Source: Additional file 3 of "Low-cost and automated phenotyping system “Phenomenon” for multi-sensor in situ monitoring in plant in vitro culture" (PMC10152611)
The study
The authors build a low-cost robot that moves a camera and other sensors over closed plant tissue culture vessels, and test whether it can record plant traits over time without opening them.

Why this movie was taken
It demonstrates the RGB camera and image processing on Arabidopsis thaliana (Col-0, no treatment compared). Five seedlings, 10 days old at transfer, share one vessel of B5 medium whitened with titanium dioxide and sealed with clear PVC foil (Trial B). Light is on 16 h per day (7 am to 11 pm). The view is top-down, in natural colour with no fluorescent marker. A trained pixel classifier keeps pixels it calls plant; everything else is set to black, so outlines depend on the classifier. Additional file 2 gives the original images. Six images per day (one every 4 h) for 16 days; printed clock 0 to 380 h. Scale bar 10 mm.

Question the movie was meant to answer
How do the visible area and appearance of the seedlings change over the culture period, as seen in automatically segmented images?

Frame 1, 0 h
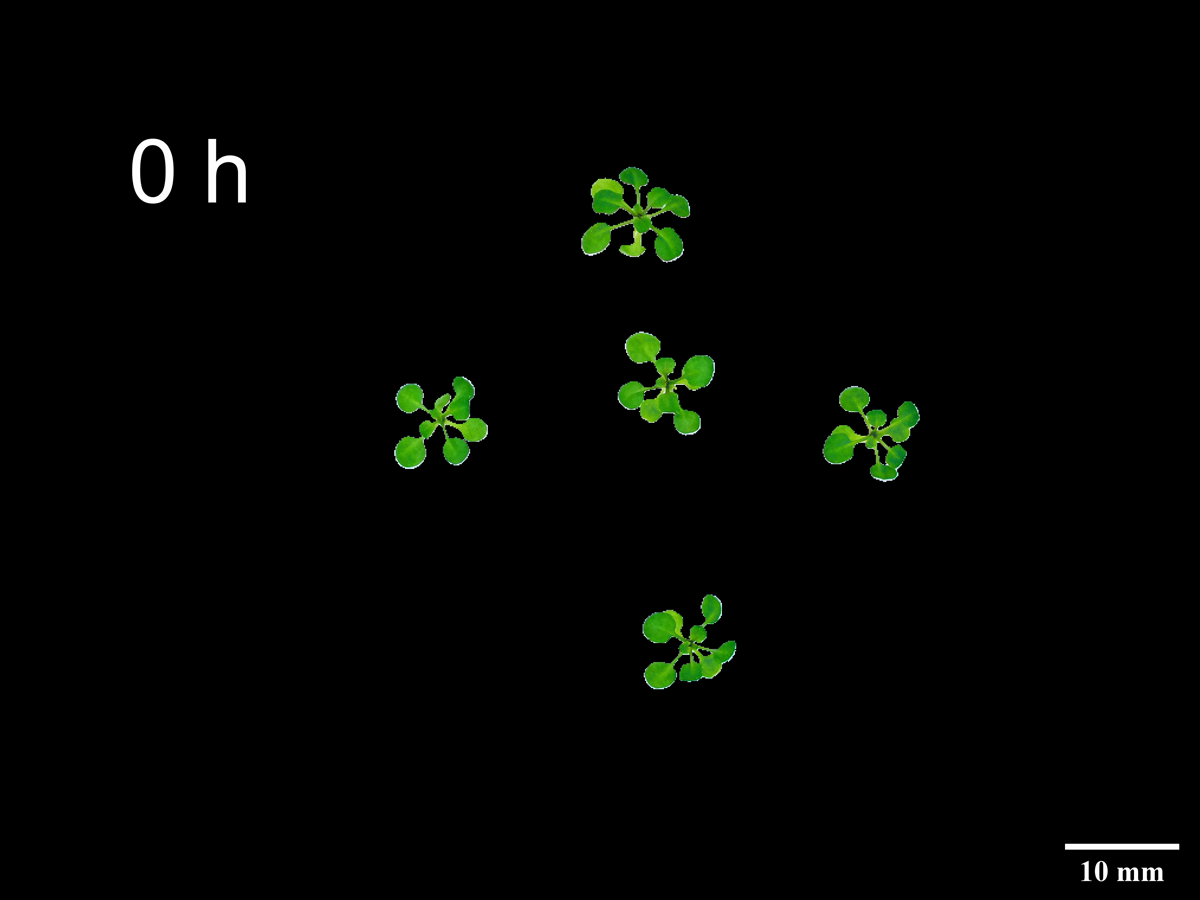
Each Arabidopsis seedling is a vegetative rosette: a shoot apical meristem at its centre initiates leaves one after another in a spiral, while the stem between them stays short. Each new leaf grows first mainly by cell division, then by cell expansion driven by turgor and wall loosening, and its petiole carries the blade outward into the light. Chlorophyll gives the leaves their natural colour and lets the classifier separate them from the whitened medium. Roots are not seen.

The movie follows 16 days of growth in a sealed vessel, where gas exchange is restricted and nutrients are finite. It measures projected area, so leaf overlap and the daily raising and lowering of leaves, known from Arabidopsis under light-dark cycles, can change the reading without any change in tissue.

At the start, all five seedlings are young, well-pigmented rosettes roughly 9 to 10 mm across their longest span, each covering about 31 to 38 mm². Their outer leaves have small, rounded, smooth-edged blades on slender petioles, typical of the juvenile phase, and smaller leaves are emerging around each apex. The paler organs lying beneath some leaves are probably cotyledons, the oldest photosynthetic organs. Little self-overlap and wide gaps between plants mean that neighbours do not yet shade one another, and no flowering stem is visible.

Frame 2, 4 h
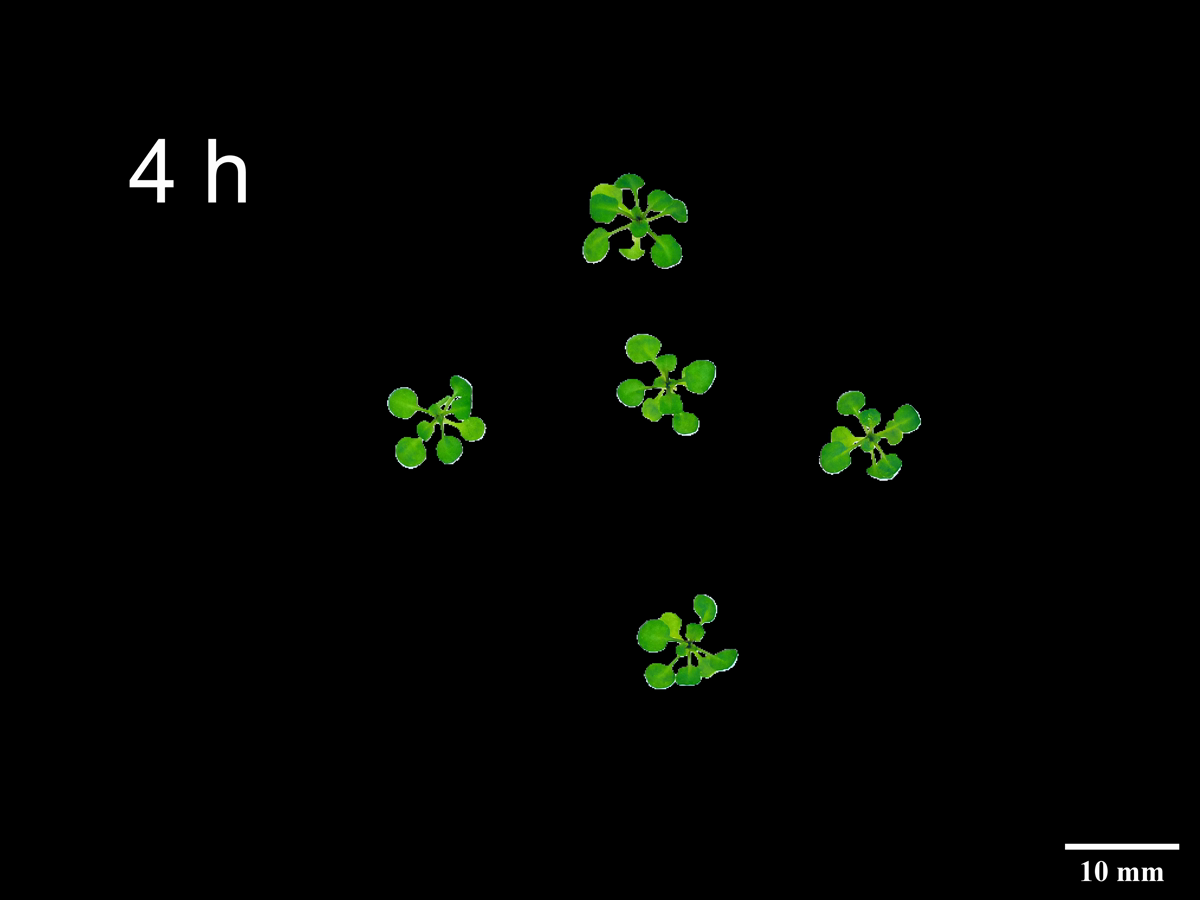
The seedlings are mainly repositioning their leaves, with too little growth in 4 h to separate from that movement. In the seedling nearest the scale-bar edge of the vessel, a large blade has swung aside and uncovers more of the pale organ beneath it, probably a cotyledon. In the right-hand seedling, one blade now faces the camera more fully while two others overlap more. The central rosette barely changes, so the shifts belong to individual leaves and are not a shared movement of the image.

In Arabidopsis, faster cell expansion on one side of a petiole raises, lowers or swings its blade, with timing set by the circadian clock and light. That is probably at work here, although seedlings settling after transfer could add to it. Visible area can therefore rise or fall without tissue gain. The leaves stay spread and evenly pigmented, with no sign of wilting so soon after transfer.

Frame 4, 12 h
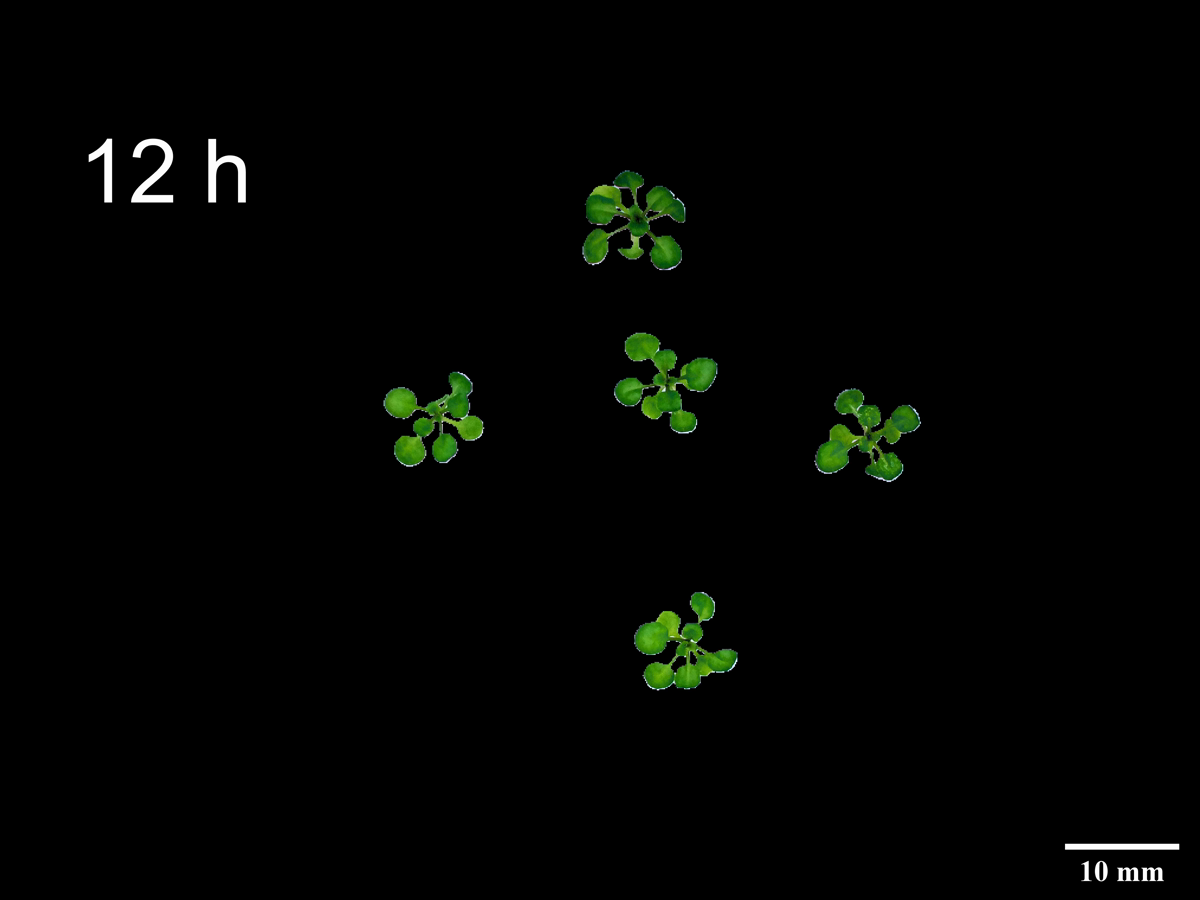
The youngest visible leaves are beginning to expand while the oldest blades hold their size, so growth is concentrated near the apex. In the left-hand seedling, the small inner leaf between two mature blades becomes broader and rounder from 4 to 12 h, and inner leaves of the central and right-hand rosettes also look slightly fuller. Their cells are probably still dividing and enlarging, fed by sugar from the older leaves, but a blade tilting flatter would look similar, so the gain is tentative.

Leaf repositioning continues on a small scale: in the seedling nearest the scale-bar edge, the lower blades separate a little more clearly, and the central rosette's lowest blade looks slightly foreshortened. No shared raising or lowering of leaves is evident.

All five seedlings darken together between 8 and 12 h, old and young leaves alike. That points to changed lighting, perhaps the dark period, and not to new chlorophyll.

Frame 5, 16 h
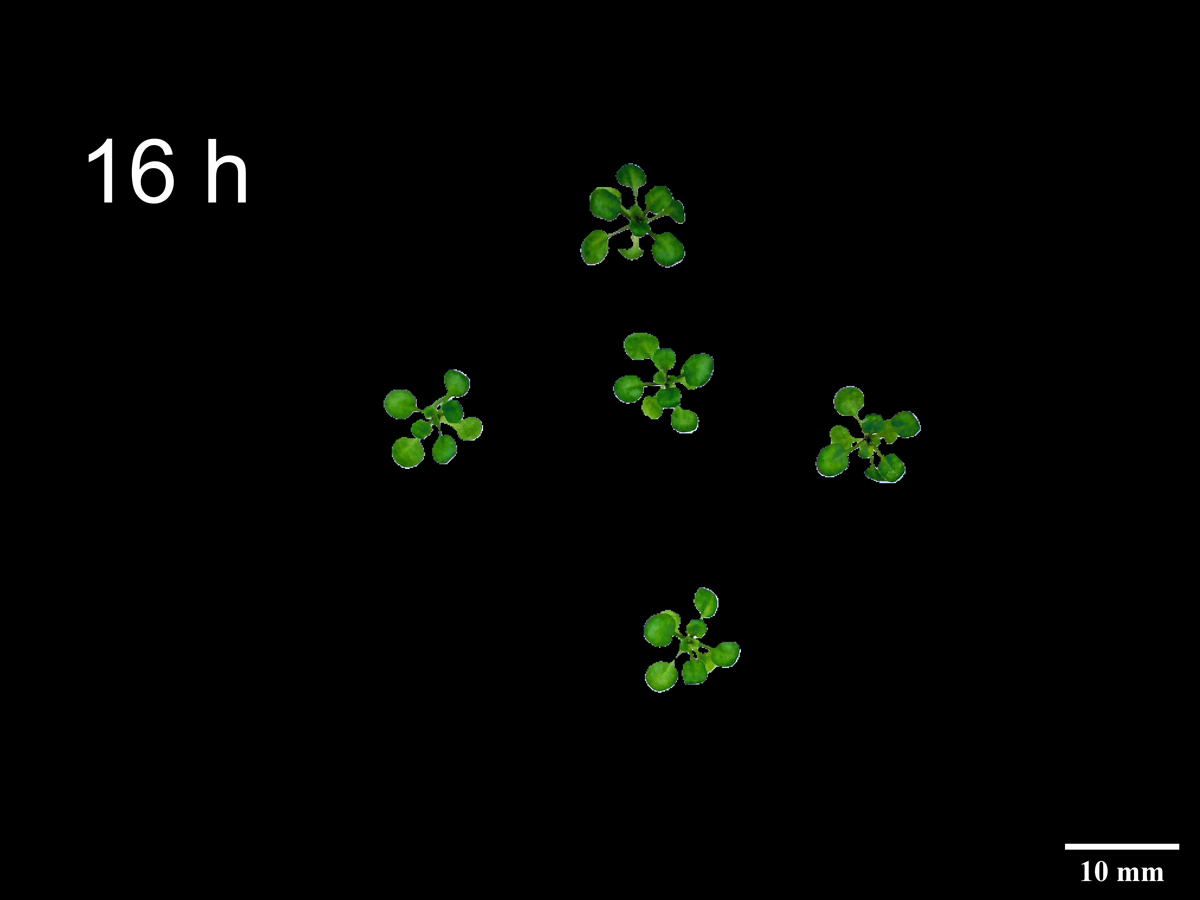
Leaf movement again dominates over growth, and part of it now reverses. In the seedling nearest the scale-bar edge, the large blade swings back over the pale, probable cotyledon it uncovered in the first 4 h, so that earlier exposure was reversible positioning, not new tissue.

Several other blades turn more fully toward the camera: the outermost blade of the seedling farthest from the scale-bar edge now reaches further out as a complete oval, and single blades in the left, right and scale-bar-edge seedlings look rounder. These leaves have probably lowered as cells on the upper side of the petiole expanded faster than those below, though some petiole elongation could add to the reach. In the right-hand seedling, an inner leaf instead shifts toward an overlapping neighbour, and the central rosette barely changes, so a shared daily rhythm is not yet shown.

The left seedling's young inner leaf does not clearly broaden further, which keeps its earlier gain tentative.

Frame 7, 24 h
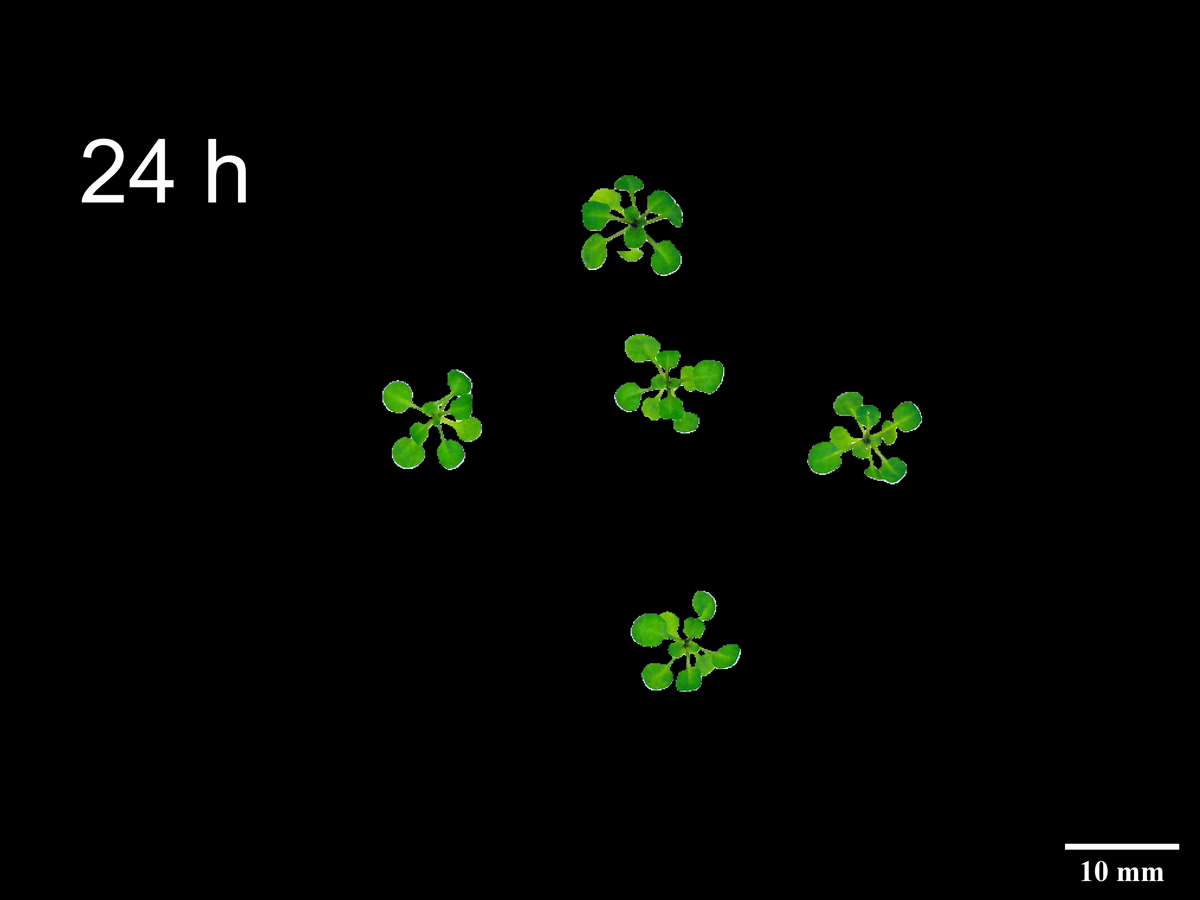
The rosettes are pushing their younger leaves outward while the older blades tilt and swing. Between 16 and 24 h, inner leaves move away from the apex in several seedlings. In the central rosette one now overlaps the outer blade beyond it, and in the seedling farthest from the scale-bar edge one looks longer and broader. Petiole elongation and blade expansion probably both contribute. Visible area at 24 h is about 14% above that at 0 h, at the same point of the light cycle, and has risen in all five plants (about 8 to 23%). This strengthens the earlier, tentative evidence of growth, though leaf posture could still account for part of it.

Large blades extend outward in the central, right-hand and scale-bar-edge seedlings, and the first and last uncover paler organs, probably cotyledons. In the seedling farthest from the scale-bar edge, the outermost blade instead becomes foreshortened, so leaf age or tilt seems to matter. The scale-bar-edge seedling's blade was also swung aside at 4 h, which hints at a daily rhythm, but one cycle cannot establish it.

All five brighten together by 20 h, which fits lights returning after the night.

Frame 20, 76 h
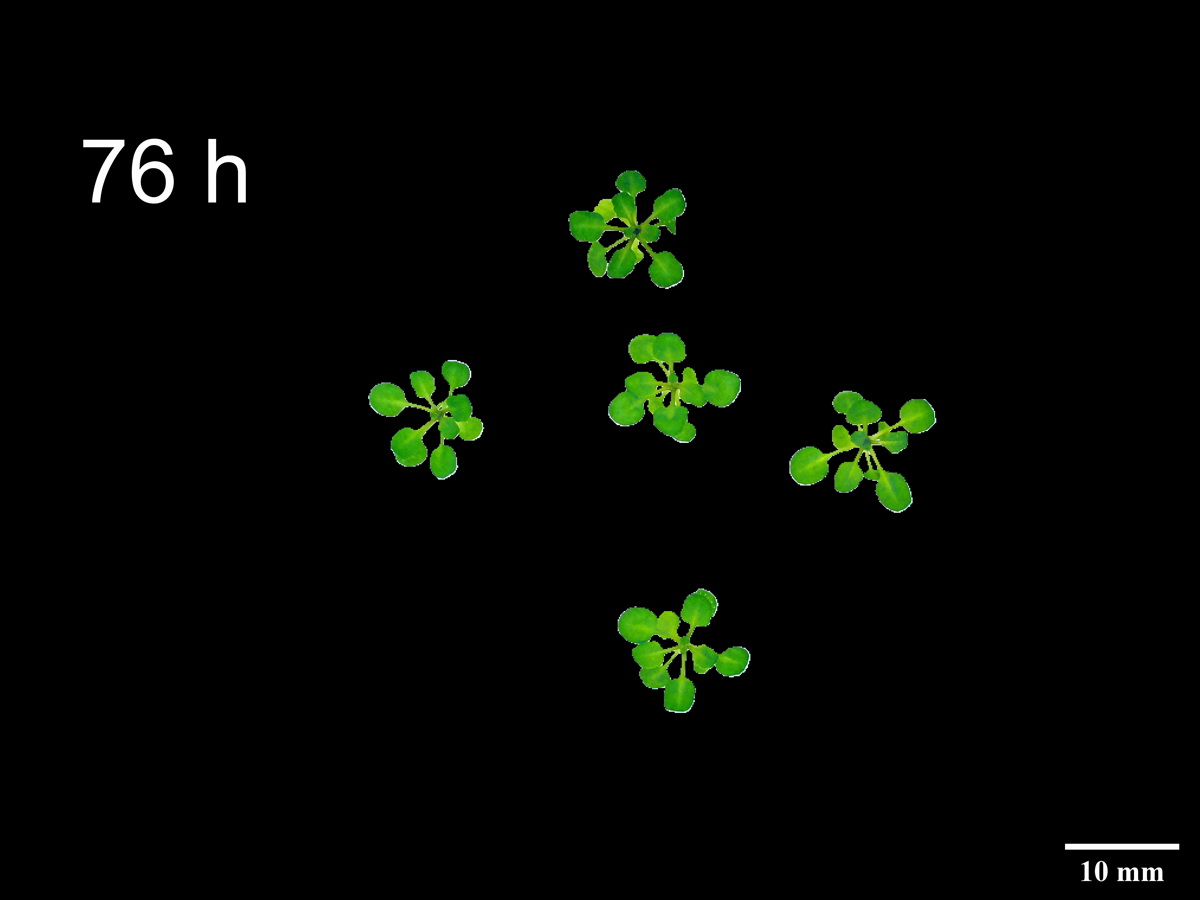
The rosettes are now clearly growing, mainly by promoting inner leaves into the photosynthetic canopy. Between 24 and 76 h the right-hand rosette widens from about 11 to 14 mm and the other four by roughly 0.5 to 2 mm, and the right-hand one stays wider even when its leaves are drawn in. Small inner leaves have gained larger blades on longer petioles: in the central rosette one now matches the older blade beside it, and in the left, right and scale-bar-edge seedlings others reach into former gaps. This confirms the tentative growth noted earlier. Cell expansion probably drives it, with division continuing in the youngest leaves.

A shared daily rhythm is now better supported: over the latest day, younger leaves foreshorten before and during the dark frames, then reach outward once light returns, probably by rising and lowering. Self-overlap is increasing, but neighbouring plants remain separate, leaves stay green and no flowering stem is visible.

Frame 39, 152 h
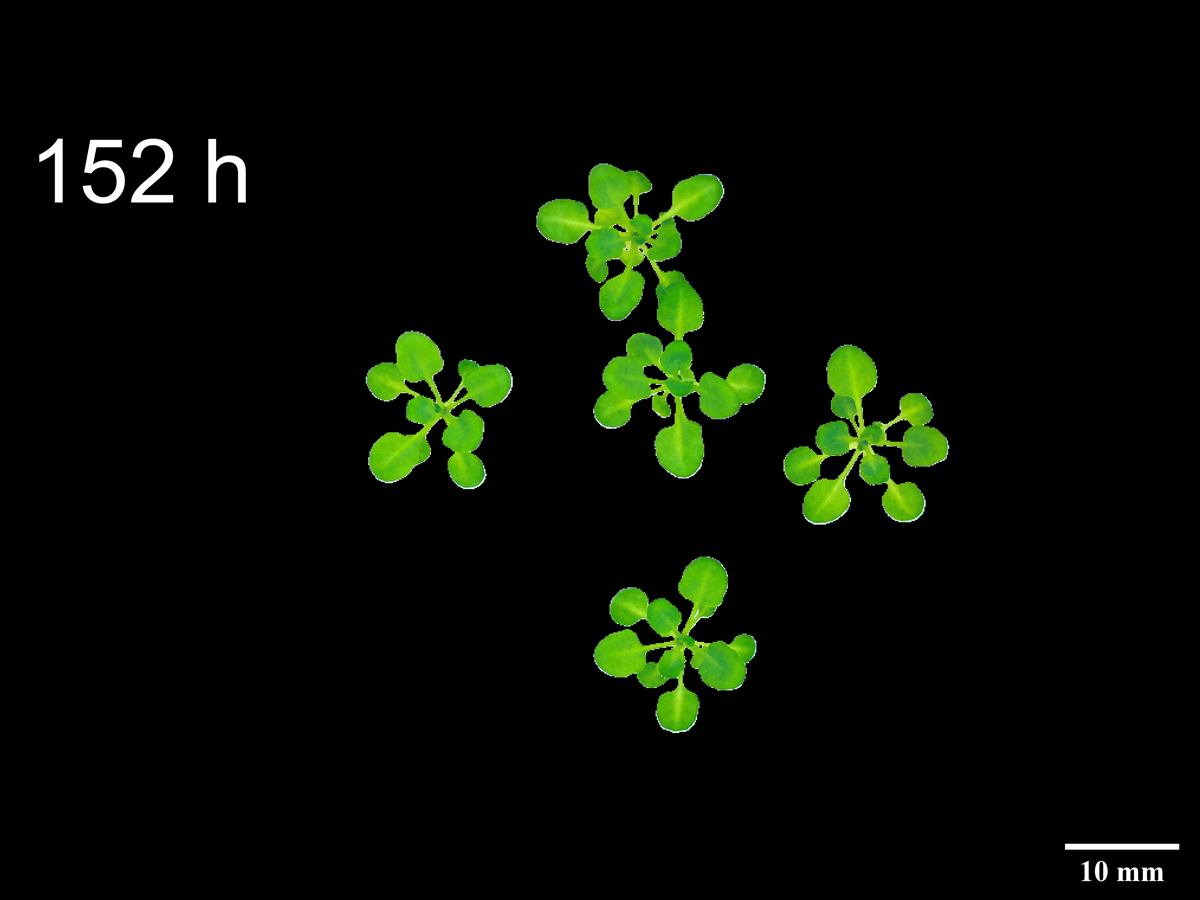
Younger leaves now make up most of each rosette's canopy, as petioles lengthen and blades expand. Between 76 and 152 h, the seedling farthest from the scale-bar edge widens from about 11 to 16 mm, and the others from about 10.5–14 to 15–17 mm along their longest spans. The youngest expanded leaves are partly drawn in at 152 h, so posture cannot explain this gain. Many newer blades are larger and more oval than the older round ones, which have grown little. Such changes accompany successive leaf positions in Arabidopsis. Most margins still look smooth, as in the juvenile phase. Small leaves are still emerging at each centre, and no stem has lifted an apex.

The central rosette has extended a leaf over its neighbour's blade, the first overlap between plants; the two blades met at about 116 h, as the leaves spread after the night. This probably shades that blade locally and hides some of its area from the camera. The daily rhythm persists: younger leaves spread in the light and begin drawing inward before dark. Leaves remain green, with no obvious nutrient or gas-exchange stress.

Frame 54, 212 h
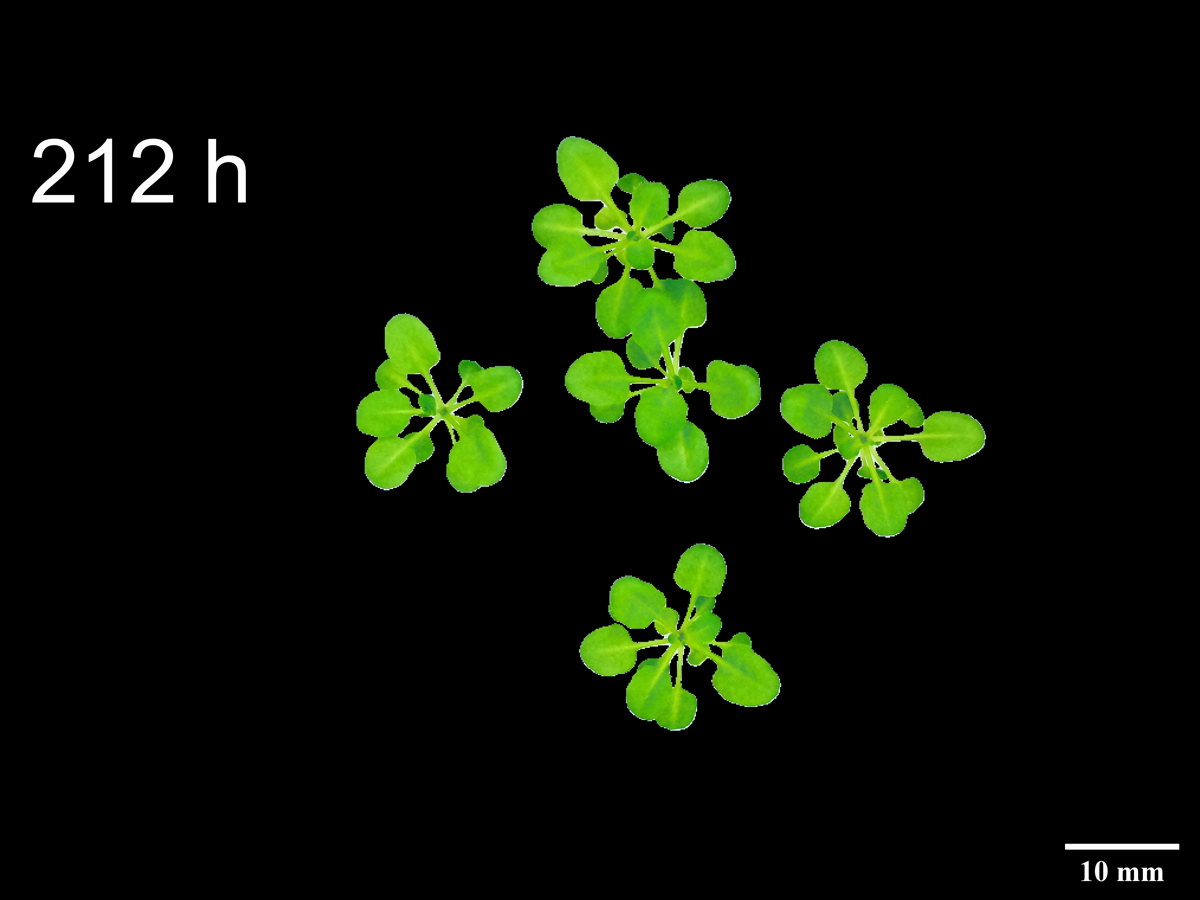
Each rosette is turning over its canopy: leaves that were small near the apex at 152 h now carry full-sized blades on long petioles, and several lie over older leaves. In the right-hand, central and scale-bar-edge seedlings, young blades now overlap the round or oval leaf beyond them. Longest spans have risen from about 15–17 to 17–18.5 mm. Visible area therefore increasingly understates total leaf area. Cell expansion probably accounts for most of this gain, while small leaves are still emerging at each centre.

The daily rhythm now changes contact between plants: in the latest cycle, the central and right-hand rosettes meet or overlap in mid-light, then separate before darkness. The blades look foreshortened by then, as expected if petioles raise them. Retraction before lights-off fits circadian anticipation, known in Arabidopsis, though constant light would be needed to prove it.

Leaves remain green, without visible yellowing or a recognisable flowering stem, so neither nutrient nor gas limitation is yet apparent.

